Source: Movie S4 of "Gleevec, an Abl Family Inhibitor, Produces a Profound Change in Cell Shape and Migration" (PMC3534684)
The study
The authors treat NBT-II cells, a rat bladder carcinoma line, with Gleevec (imatinib), an inhibitor of Abl family tyrosine kinases. The cells are plated at low density on collagen-coated dishes, where they migrate individually. The authors examine cell shape, migration, adhesion and contractility with and without the drug.

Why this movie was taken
It follows several cells in one field, imaged immediately after treatment with 20 µM Gleevec, on 10 µg/ml collagen. There is no untreated panel. It is a single panel of time-lapse DIC (transmitted light, no fluorescent marker), 20× objective, one frame every 5 min, 20 frames; the printed clock runs from 00:00:00 to 01:35:00 (h:min:s). No scale bar is printed. Coloured dots and lines are overlaid on the cells; the caption does not explain them, but the methods say positions were tracked manually at the centre of the nucleus, so they are most likely these tracks. Colours appear only to distinguish cells, and blue is used for two.

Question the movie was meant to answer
What do the shape and movement of individual cells look like over time after Gleevec is added?

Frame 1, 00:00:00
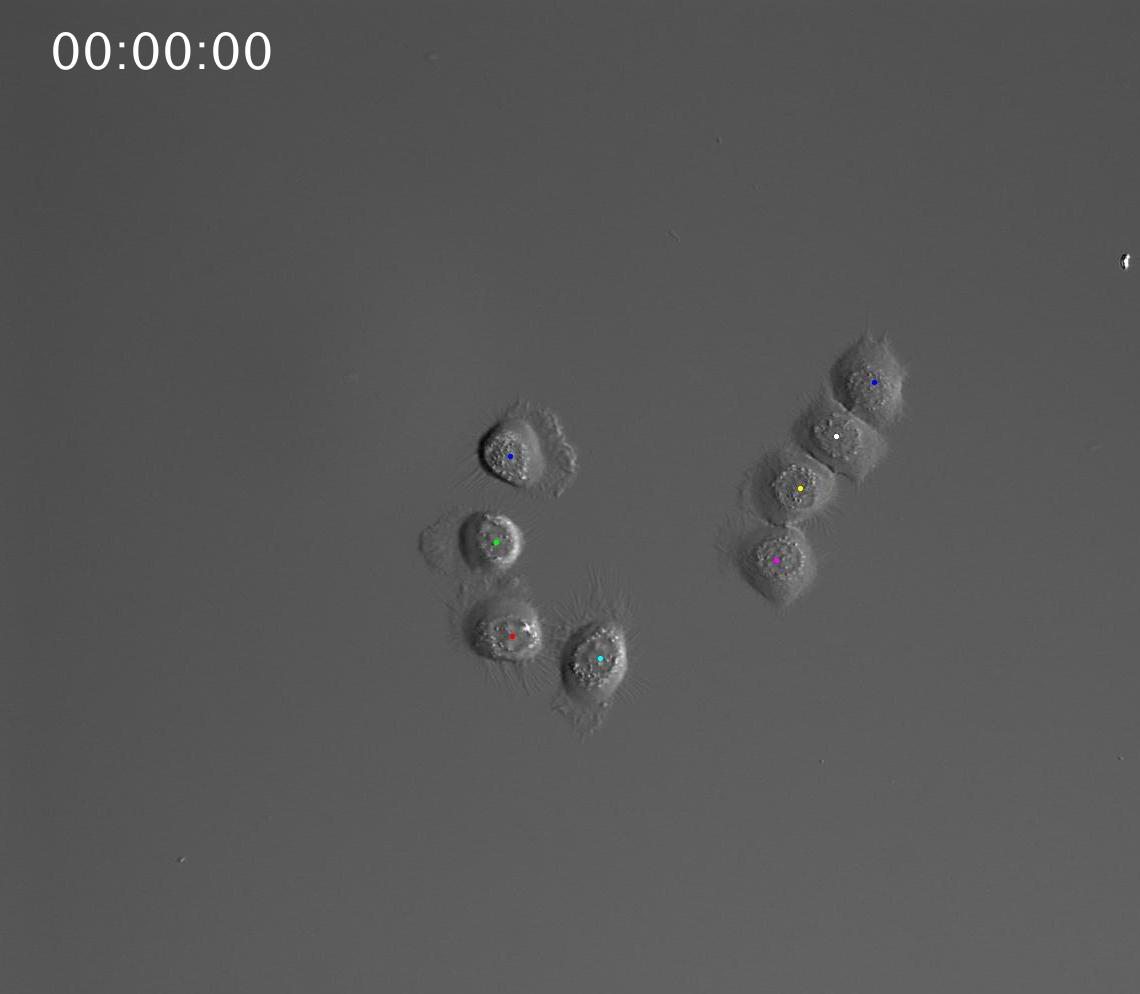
NBT-II cells are epithelial carcinoma cells that crawl on collagen by coupling three activities: branched actin pushes a flat lamellipodium forward, integrin adhesions grip the collagen, and myosin II contraction pulls the cell body along and frees the rear. In other cells, Abl and Arg kinases tune all three, acting through actin regulators, adhesion proteins such as paxillin and Cas, and Rho-dependent contractility. Gleevec blocks these kinases (also Kit and PDGF receptors), so the movie asks how cell shape and travel change once that signalling is lost.

As the drug has only just been added, this frame is probably close to the starting state. Four cells lie loosely grouped, and some are clearly polarized: the uppermost spreads a broad, ruffled lamellipodium on one side while thin straight fibres trail from the opposite edge, most likely retraction fibres still stuck to the collagen. Its neighbour extends a thin lamella from a tall, rounded body, and the lowest has a protrusion opposite a dense fringe of fibres. The other four cells form a chain, joined at narrow or straight borders that suggest cell-cell adhesion, and look flatter with less obvious fronts. Granules, probably vesicles and organelles, ring each nucleus. Movement cannot be judged yet.

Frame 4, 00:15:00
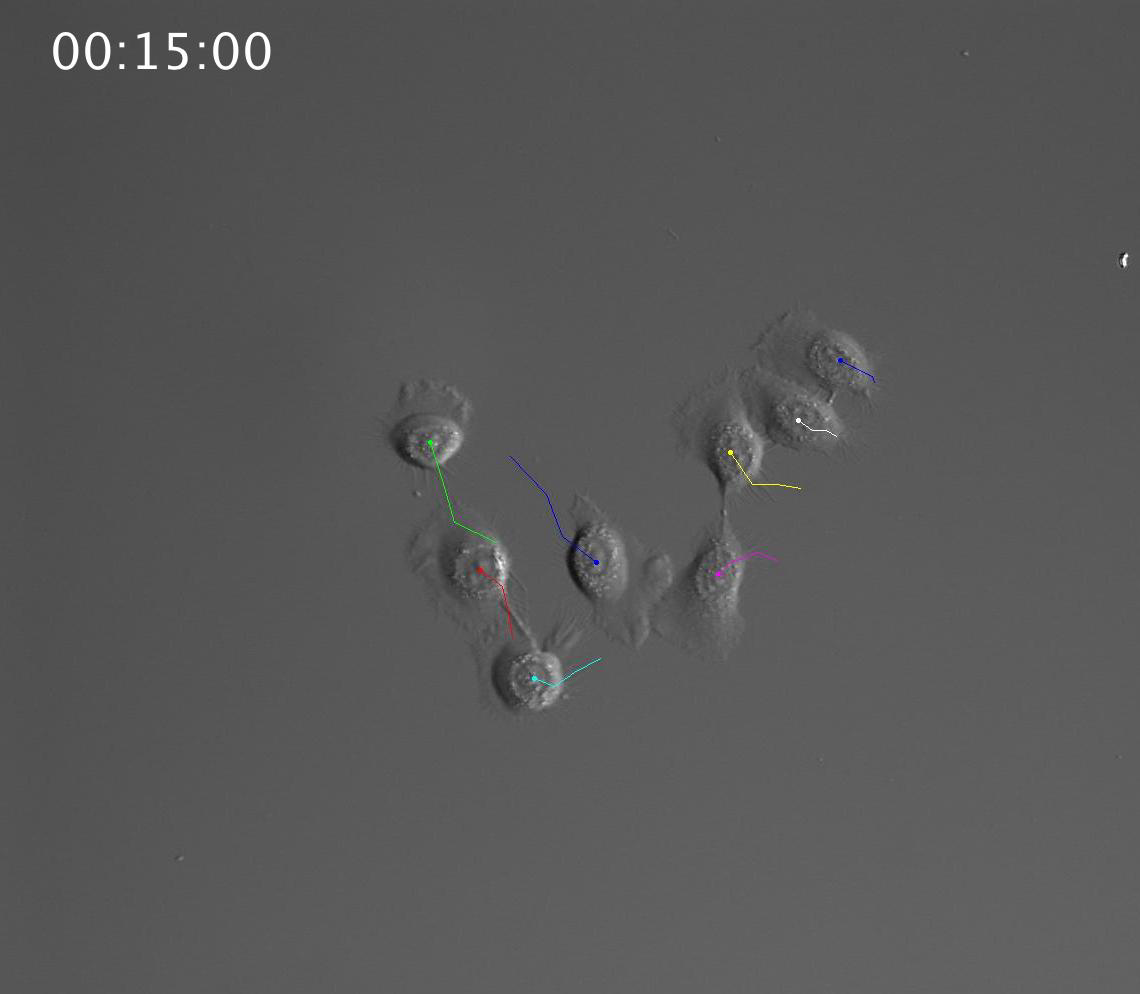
All eight cells are crawling, so the full cycle of protrusion, grip and rear release still runs 15 minutes into Gleevec. Without an untreated panel, the drug's contribution can't be judged. The two fastest cells, the formerly uppermost one and its tall, rounded neighbour, have each travelled about two body widths behind broad lamellipodia. The neighbour's front swings round and its nucleus turns to follow, consistent with actin assembly being redirected along the edge, with contraction then pulling the body after it.

The chain cells have now also broken symmetry, spreading lamellae mostly on the side facing the loose group. As its two lowest members pull apart, their junction narrows to a thin thread, supporting real cell-cell adhesion that holds under traction. A similar tether stretches between two cells of the loose group where their fibre fringes had met; it could be a new contact or a retraction fibre. The formerly uppermost cell's lamella now reaches that of the lowest chain cell.

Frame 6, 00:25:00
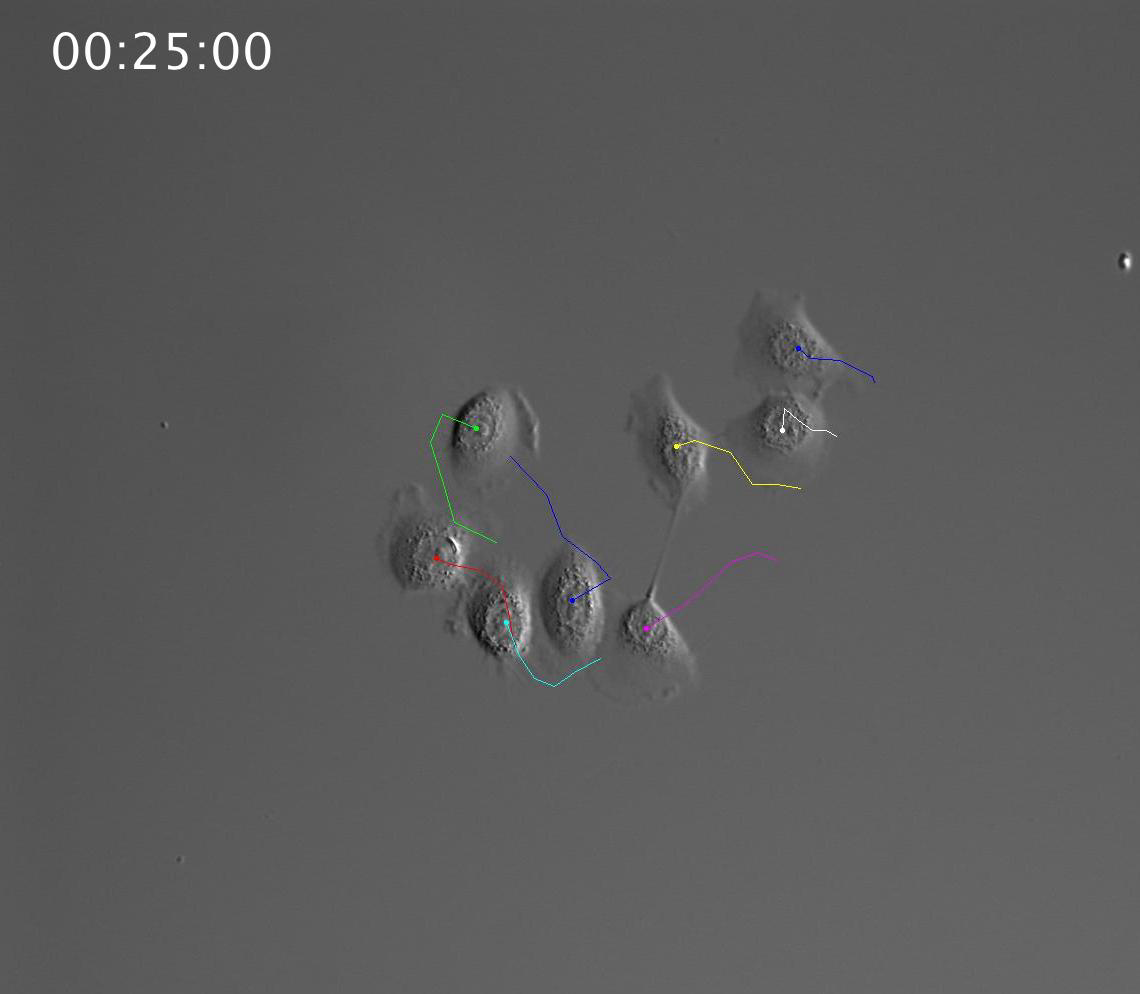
The cells remain motile at 25 minutes into Gleevec but now turn sharply, so they can evidently rebuild a front within about 5 minutes. The formerly uppermost cell, whose lamella had reached the lowest chain cell, draws that side into a compact ruffle and then reverses away. This fits contact inhibition of locomotion, where touch locally suppresses protrusion, although a spontaneous turn is possible. The tall, rounded cell turns back without an obvious contact: its lamellipodium shifts around the edge first, and the nucleus follows.

The lowest chain cell advances behind a broad fan while its tether to the next cell lengthens from under one body width to about two, staying straight and unbroken. That suggests a tensile strand, probably held by cell-cell adhesion and fed by membrane and cytoskeleton. The loose group's tether has vanished as its lower cell moves onto its neighbour's former ground. Fewer fibres are visible, but focus has shifted, so adhesion loss cannot be inferred.

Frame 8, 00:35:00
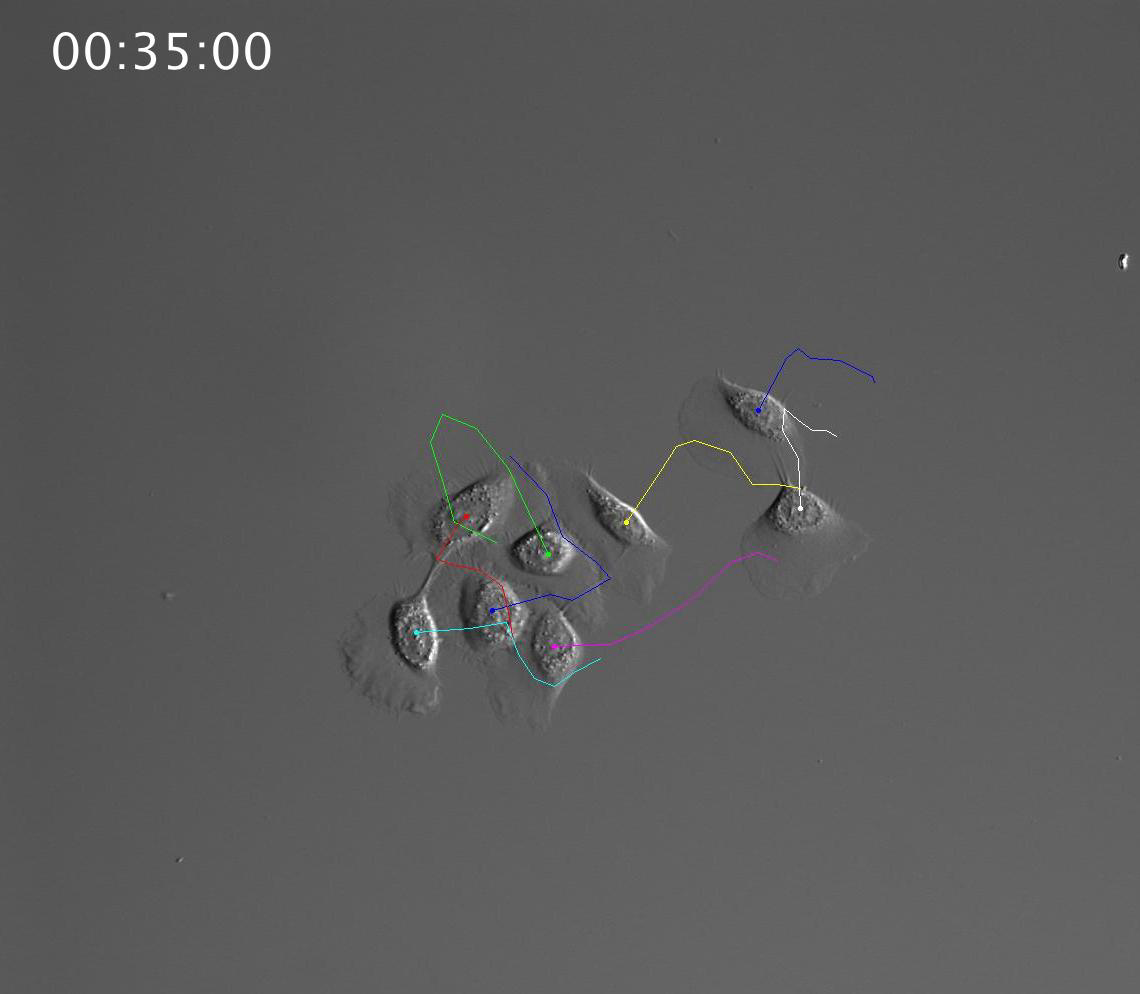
All eight cells speed up together between 30 and 35 minutes into Gleevec, their mean step nearly doubling from a level that had been steady since the start. Clustered, separating and tethered cells change at once, so a shared cause, such as drug action building up or recovery from handling, fits better than release of individual cells. Only a control could tell which.

The upper two chain cells, in contact at 25 minutes, turn and separate: the lower sends a broad fan directly away from the contact, leaving thin strands behind, while the upper then swings its lamella to the side. Protrusion away from the touch point fits contact inhibition.

The long tether survives to 30 minutes, then is gone by 35, so its adhesion probably failed or one cell reeled it in. A new, thicker tether joins two loose-group cells as they crawl apart.

Several cells take on a crescent form from 30 minutes, a smooth, taut rear opposite a wide lamella, suggesting contraction confined to the back. In sharper focus, most crescent rears carry few fibres while rounder cells keep short fringes, so part of the earlier fibre loss is probably real.

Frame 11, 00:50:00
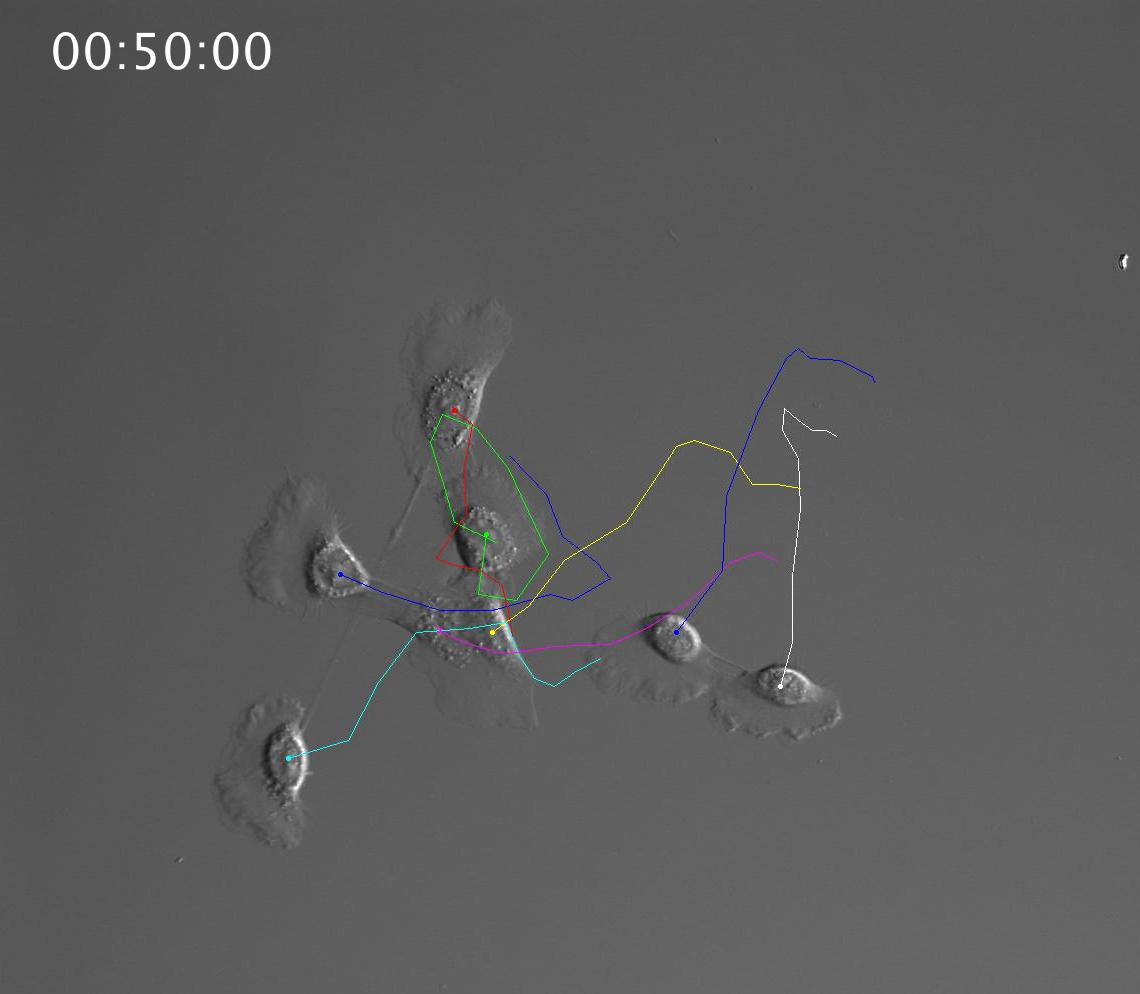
All eight cells now travel faster than in the first 20 minutes, with a mean step about twice as long. The gain ranges from about 1.3-fold in the tall, rounded cell to about fourfold or more in the upper two chain cells; the loose-group cell heading outward gains 2.5-fold behind a wide lamella. A drug effect building up or recovery from handling could be shared by all, with contacts shaping how much each gains; without a control these can't be separated.

Contact has mixed outcomes. The tall, rounded cell crawls in among two chain cells, then rebuilds its lamella on the far side and backs out, as contact inhibition would predict. Those two chain cells instead press together until their border is hard to trace, and both slow. Touch therefore biases polarity here rather than dictating it.

The thick tether stretches over several body widths as its owners diverge. Its lower part thins to a faint thread, yet at 50 minutes its two parts still lie on one straight line, so it is probably intact and under tension where the formerly uppermost cell's rear crosses it. A strand left between the upper two chain cells also persists.

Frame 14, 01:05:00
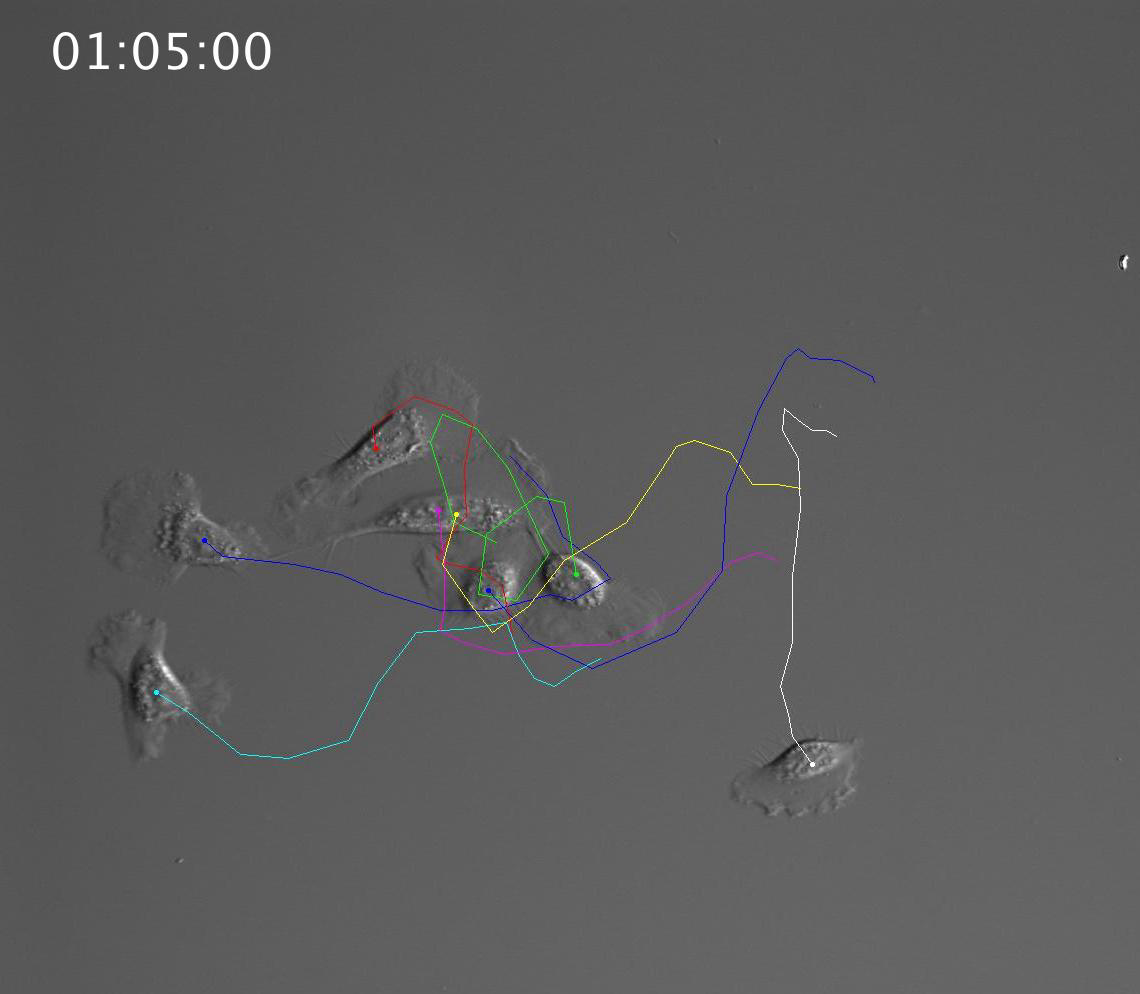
The closely pressed chain pair now behaves as one unit: the two cells turn, stretch into a shared spindle with two nuclear regions visible at 60 minutes, and travel together. Adhesion is probably coupling them mechanically, though one may also overlap the other. Strands tie the pair both to the formerly uppermost cell, now moving away, and to the tall, rounded cell.

The loose group's long tether parts by 55 minutes. Its upper end shrinks to a beaded stub, while its lower end hangs kinked from the tail of the formerly uppermost cell that crossed it, so that cell probably caught the strand; by 60 minutes it is gone.

The strand between the upper two chain cells is gone by 55 minutes. One stays fast and crawls up to the crowded pair, while the other slows to about half its pace of 35–50 minutes despite an intact crescent shape, though still above its starting pace. Losing a tether therefore does not by itself raise speed.

Several cells lose their single front. The tall, rounded cell extends a narrow arm, then drops it and turns back behind a new fan, while two loose-group cells spread lamellae on opposing sides by 65 minutes. Competing fronts probably pull against each other, which would slow travel; Gleevec, contact or normal turning could cause this.

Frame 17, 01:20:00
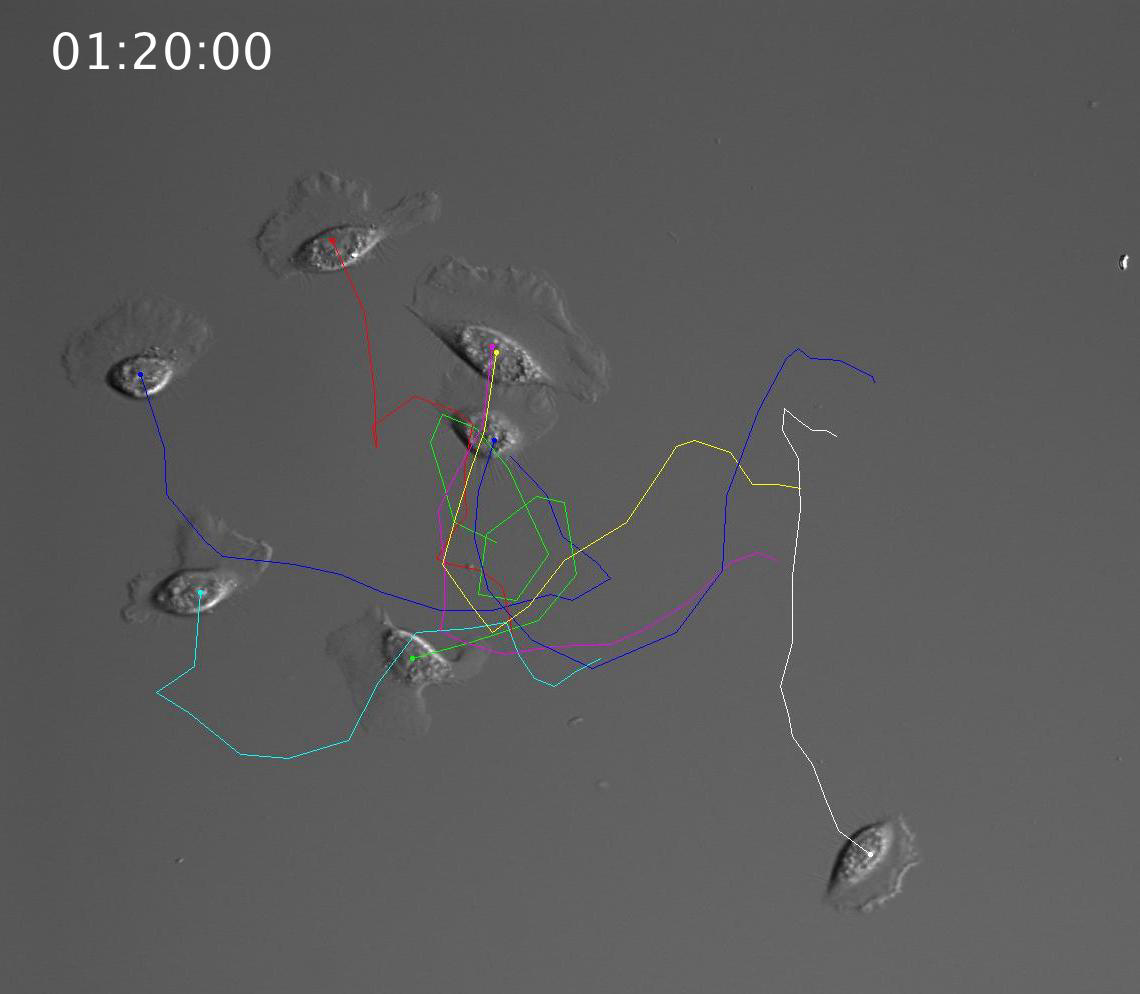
The closely pressed pair now moves like one cell. At 70 minutes taut strands still tie it to the tall, rounded cell; its strand to the formerly uppermost cell has gone, leaving a knobbed tail. By 75 minutes strands and tail have gone and the spindle becomes a crescent with one broad lamella. No border is visible, but the tracking dots sit near the middle of a body that still hints at two nuclear regions, so their coincidence does not show that the nuclei merged. Tight adhesion, overlap or fusion remain possible in DIC.

The fast former chain cell follows directly behind the pair, its lamella reaching their rear, rather than retreating as contact inhibition would predict.

The formerly uppermost cell and a loose-group cell that had opposing fronts turn and run as crescents, the latter speeding up markedly. One dominant front probably removes the internal tug-of-war. The lower-left loose-group cell fits too: it creeps with several lobes to 75 minutes, doubles back, then takes a step about three times longer behind a broader lamella. The tall, rounded cell keeps a single fan and its pace to 75 minutes, then splits into several lobes at 80. The outlying former chain cell stays slow with a single front, so shape alone doesn't set speed.

